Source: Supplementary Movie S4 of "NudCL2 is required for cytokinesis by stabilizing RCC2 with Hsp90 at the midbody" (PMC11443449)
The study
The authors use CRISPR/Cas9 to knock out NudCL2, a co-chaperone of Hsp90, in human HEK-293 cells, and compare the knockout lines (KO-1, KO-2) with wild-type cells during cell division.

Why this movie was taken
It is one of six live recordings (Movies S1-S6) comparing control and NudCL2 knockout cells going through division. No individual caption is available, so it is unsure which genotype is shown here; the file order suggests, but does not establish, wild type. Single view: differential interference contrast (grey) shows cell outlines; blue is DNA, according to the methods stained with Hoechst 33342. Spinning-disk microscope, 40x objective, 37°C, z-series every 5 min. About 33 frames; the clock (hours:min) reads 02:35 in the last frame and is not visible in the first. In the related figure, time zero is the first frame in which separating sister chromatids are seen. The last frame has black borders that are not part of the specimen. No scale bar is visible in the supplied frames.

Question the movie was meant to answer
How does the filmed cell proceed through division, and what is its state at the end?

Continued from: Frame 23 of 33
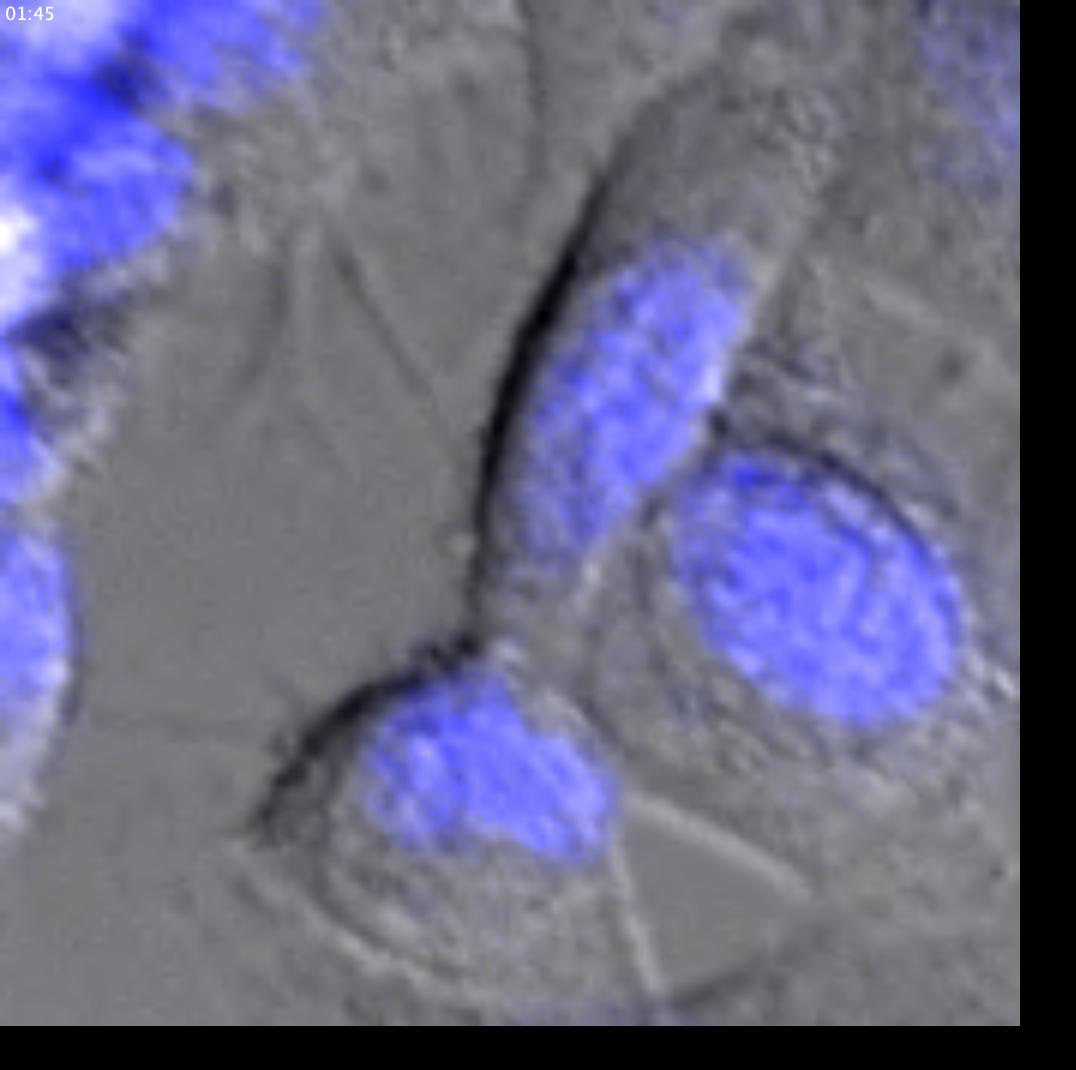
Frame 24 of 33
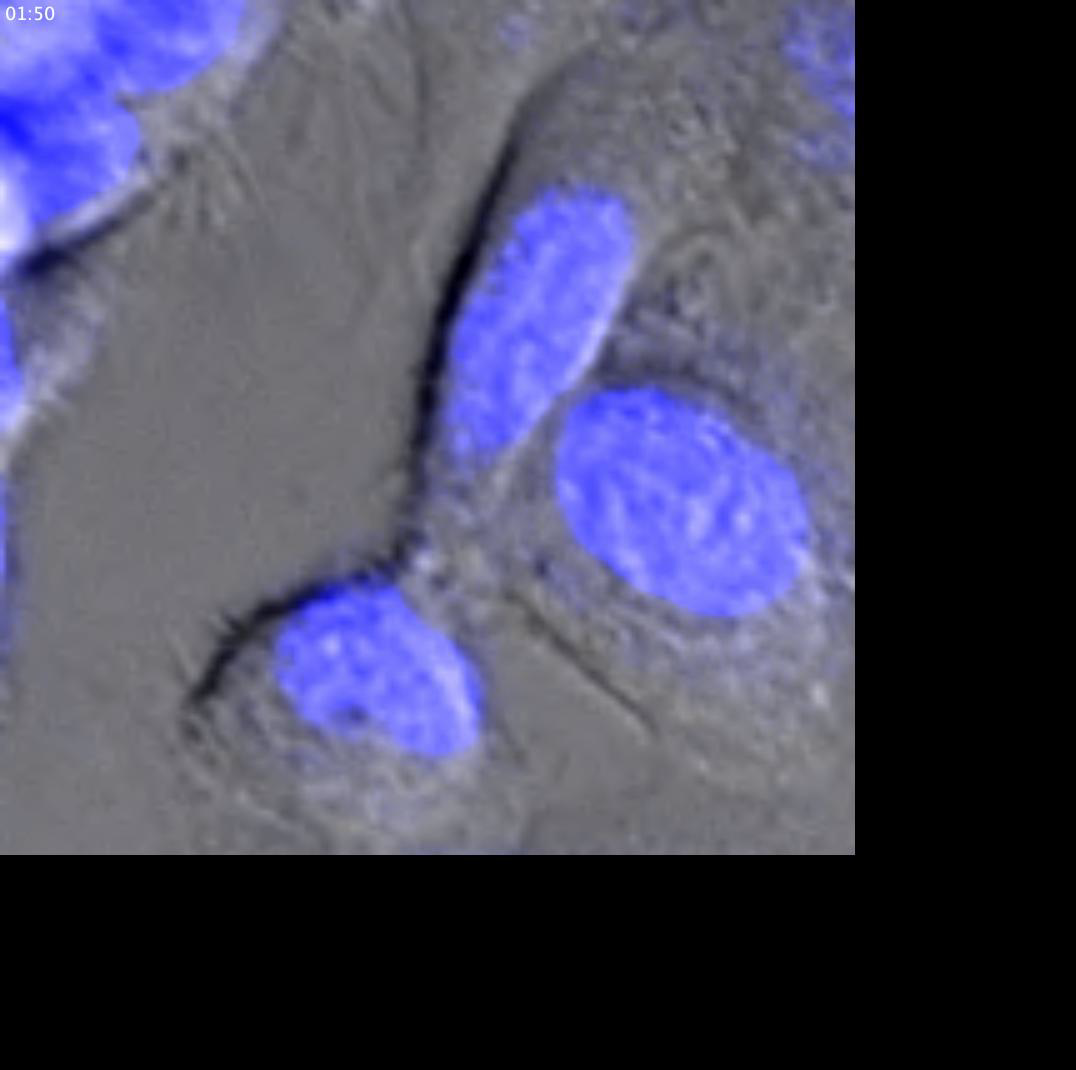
The daughters keep moving apart: their nuclei are about 13% further from each other than five minutes ago, once the smaller drawing of the whole picture is allowed for. That change of scale makes all three nuclei look shrunken, which is not biological. The picture is also sharper. The upper nucleus now measures some 15–25% longer, against about 6% for the interphase neighbour's, but its end toward the sister has become nearly as bright as the rest, so the earlier paleness was mostly focus and much of the gain is an end that was dim before.

The lower nucleus rounds out as its cell shifts away from the neighbour. Its hollow has nearly closed, leaving a small dark spot near that edge. Continued envelope growth and chromatin expansion could fill in such a fold, but the change comes in a single frame together with the sharper plane, so focus may account for much of it; the spot may be a remnant of the fold or a nucleolus. Short spikes along its taut free edge are probably filopodia or retraction fibres.

The sisters still meet at the small knot even as their nuclei separate, so some attachment persists, either midbody or adhesion. The interphase neighbour's border now runs into the same knot. No DNA strand crosses it, and abscission remains unresolved.

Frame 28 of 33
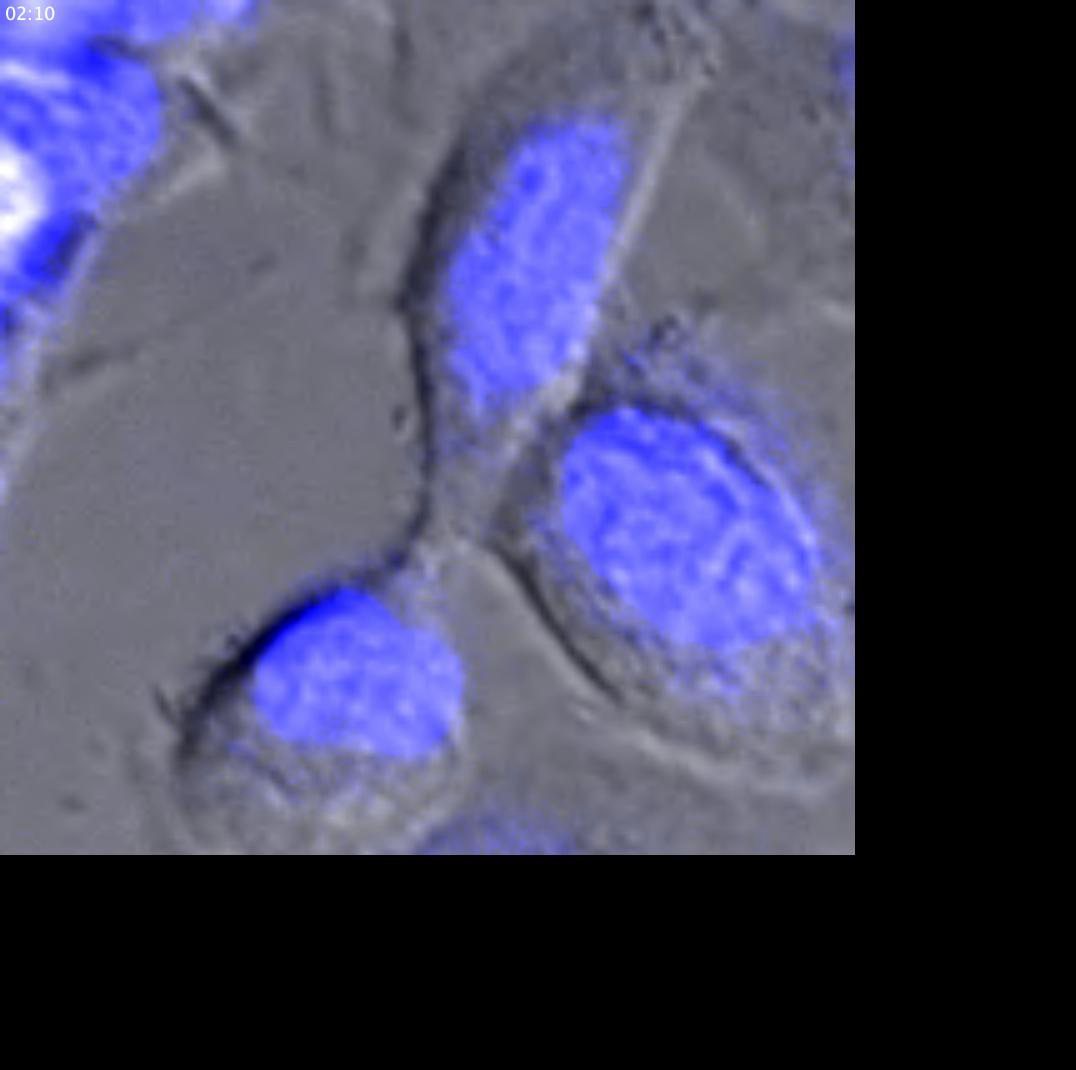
The daughters' cell bodies go on pulling apart while their junction holds, so the sisters are moving away from each other without letting go. Their nuclei gain another 18% or so in separation between 01:50 and 02:10. The upper nucleus does most of the moving, retreating along its cell axis and leaving a longer, nucleus-free tail that narrows to the same knot. Actomyosin tension and traction at the far end probably draw the cell body away while this point stays anchored. By 02:00–02:05 its neighbour-side flank is straight and a gap opens beyond it, while its free margin bulges to a blunt point, perhaps a new adhesion or protrusion.

The lower daughter withdraws its pointed tip by 02:05 and becomes more compact, so the earlier fan was a transient shape. Its nuclear hollow and dark spot fade together, favouring a remnant fold over a nucleolus.

The continuous outline through the knot fits a persistent midbody bridge, but adhesion could look the same, and the interphase neighbour touches the same place, so a three-cell contact could also anchor it. No DNA strand crosses it. A bridge still uncut at this time would not be abnormal: in HeLa cells bridge microtubules are severed on average 90 minutes after furrow ingression, and the membrane is cut well after that (PMC10908825).

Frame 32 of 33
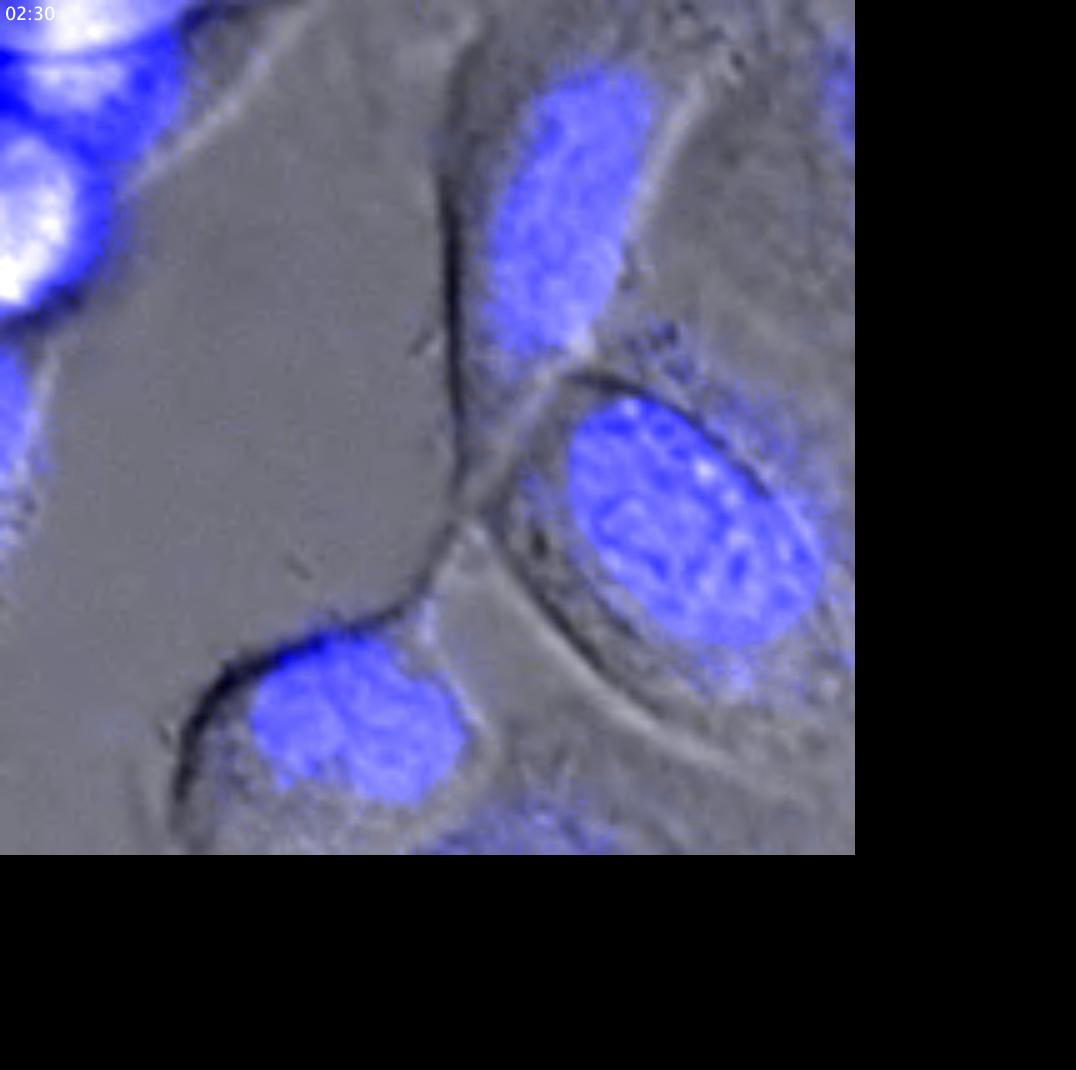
The sisters keep pulling apart but stay connected, and the link between them is being drawn out under tension. The nuclei separate only slightly more until 02:20, when the upper daughter's free margin is drawn to its sharpest point, with a fine fibre leading from it into the open space. By 02:25 the gap between the nuclei has widened by roughly a tenth in one step, and the lower daughter tapers into a longer neck that reaches the junction. The upper daughter's point is gone at the same time and its free margin is straight, so that point was a transient attachment or protrusion. A straight edge is what actomyosin produces when it pulls between two anchors after a third lets go, and losing that side anchor may have freed the cell body to move. A focus change at the same time may sharpen these edges.

The interphase neighbour's border still meets the junction, as it has since about 01:50, and by 02:30 the thinned link shows this plainly. The three-cell contact could therefore anchor it, which weakens the midbody reading, though a stretched bridge still fits.

The lower nucleus is again slightly indented on the side away from its sister, so the earlier fold was probably out of focus or reversible rather than permanently closed. No DNA strand crosses the link, and abscission remains unresolved at two and a half hours.

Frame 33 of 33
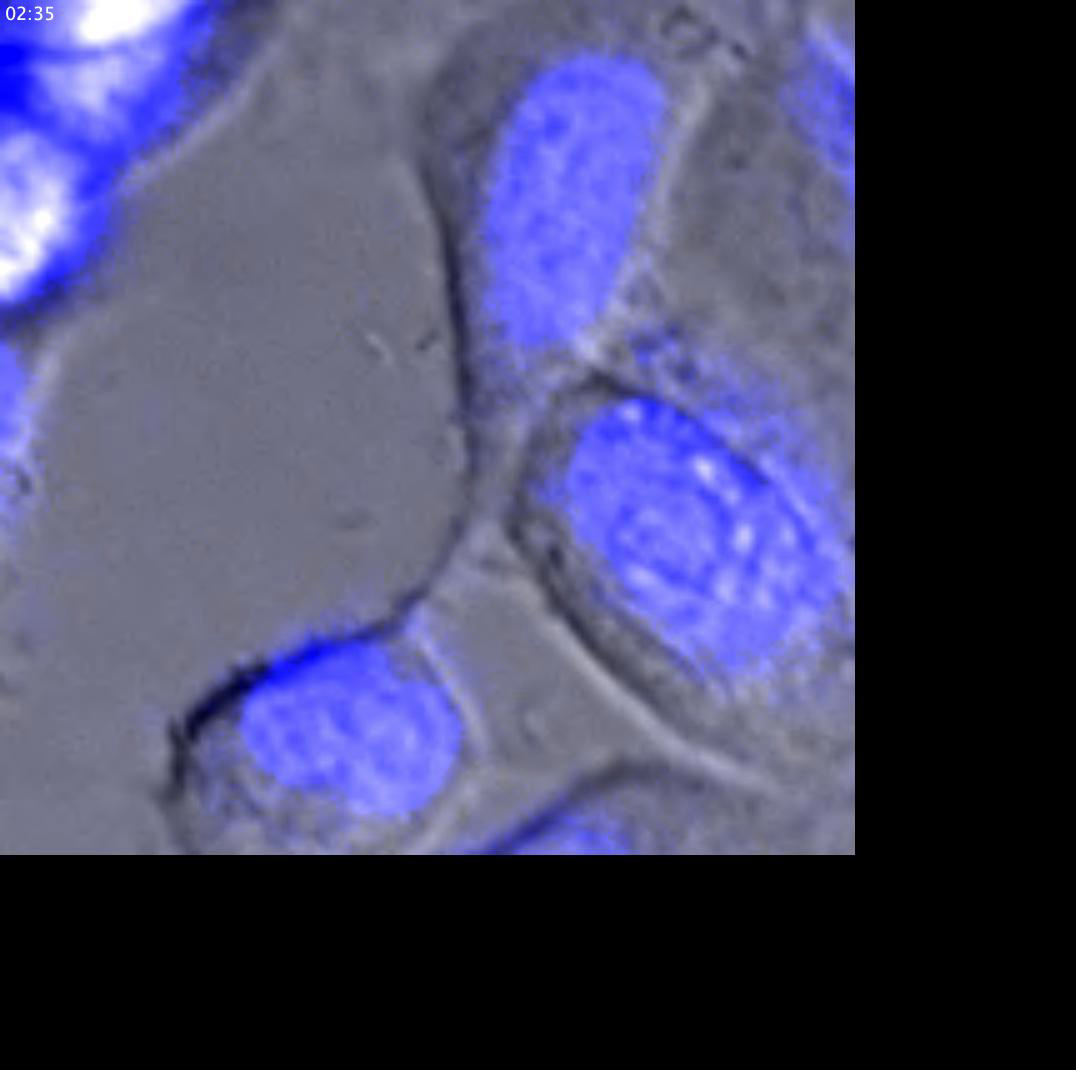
The pair ends as two separate-looking interphase cells, each with one nucleus, still joined or touching through the thin link. Their nuclei are now about twice as far apart as at 01:35. The main change from 02:30 is in the link: the upper daughter's free margin bows inward as it runs into the lower daughter's neck, the shape a contractile edge takes between anchors. The outline there softens without a visible cut or recoil, and a focus shift could explain part of this.

The upper nucleus is a smooth oval and the lower one looks rounder, its indentation faint again. That indentation lasted through the lower cell's respreading and has come and gone since, so whether it is a real fold that is filling in or depends on the focal plane stays open, and an unlabelled centrosome cannot be placed there.

The furrow has not regressed into a binucleate cell, and no micronucleus or DNA bridge is visible, so segregation and furrowing succeeded at this resolution. Without a midbody label, neither abscission nor its delay can be judged. A link at 02:35 fits normal human abscission timing, since in HeLa cells the bridge membrane is cut well after the microtubules are severed, which itself takes 90 minutes on average from furrow ingression (PMC10908825). It would fit a late-cytokinesis defect as well, so the outcome does not reveal the genotype.

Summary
A dividing human cell rounds up, parts its sister chromatids and pinches in two, then its daughters rebuild nuclei and adhesions. Normally, cohesin cleavage frees the sisters, a RhoA-driven actomyosin ring cuts the furrow, and ESCRT-III severs the last bridge; none of these is labelled here. This cell starts round, with condensed chromosomes in an off-centre band. Two chromatin plates are apart at 00:00, and a deep furrow forms by 00:05. The polar blebs subside by 00:10. From 00:25 to 00:55 the Hoechst-stained masses become rounder, although a display change causes most of their sudden swelling. The upper daughter respreads by 00:55, while its sister stays round until about 01:20 and flattens by 01:35. Both then take interphase shapes. From 01:40 their nuclei move apart, roughly doubling their distance by the end, while a thin junction persists, probably under actomyosin tension. At 02:35 each daughter has one nucleus, and they are still joined or touching at a narrow point that also meets an interphase neighbour.

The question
The movie answers this partly. It clearly shows bulk chromatin separation and furrowing within about five minutes (frames 2–3), then nuclear re-formation and respreading (frames 13–21). The end state is two daughters with one compact nucleus each, and no binucleate cell, micronucleus or DNA bridge is visible (frame 33). A faint bridge during anaphase cannot be excluded, because the display hides dim DNA in frames 2–6. Completion of abscission is not answered: a thin link remains in frames 24–33, but without a midbody or membrane label it could be a bridge or simple adhesion. Entry into mitosis was not filmed, so its duration is unknown. The study's supplement reports that NudCL2 deletion leads to cytokinesis failure, and in Movies S5 and S6 furrowed pairs come back together and appear to end as two nuclei in one cell. This pair does not, which fits a control, but the genotypes are not captioned, and one cell cannot show what NudCL2 does.

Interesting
1. The sisters respread about half an hour apart (00:55 versus 01:25–01:35), although their chromatin looked alike until 00:50. Local contacts, unequal inherited adhesions or an off-centre division could explain this. The delay is clear, its cause a guess. Isolated cells on adhesive micropatterns, with paxillin and actin labelled, would separate contact from inheritance.

2. The link persists while the daughters retreat (01:40–02:35), and a neighbour meets it from about 01:50. In Movie S1 a bare, thin bridge with a dense dot, probably the midbody, is still uncut at 02:20; no such dot is visible here. Neighbour contact could hold the sisters together or alter bridge tension; in HeLa cells, pulling on the bridge inhibits abscission (PMC9730121). I am fairly sure that contact persists, but unsure what it is. Imaging membrane, tubulin and CHMP4B, then laser-cutting the link or removing the neighbour, would test this.

3. The daughters end with different nuclear shapes: elongated in the stretched upper cell, rounder in the compact lower one. Cell tension may shape new nuclei, with moderate confidence because focus varies. Earlier work found that NudCL2 stabilises myosin-9, a non-muscle myosin (PMC7360774), so the same tension could be a point where its loss acts. Three-dimensional lamin imaging before and after myosin inhibition would test the tension idea.

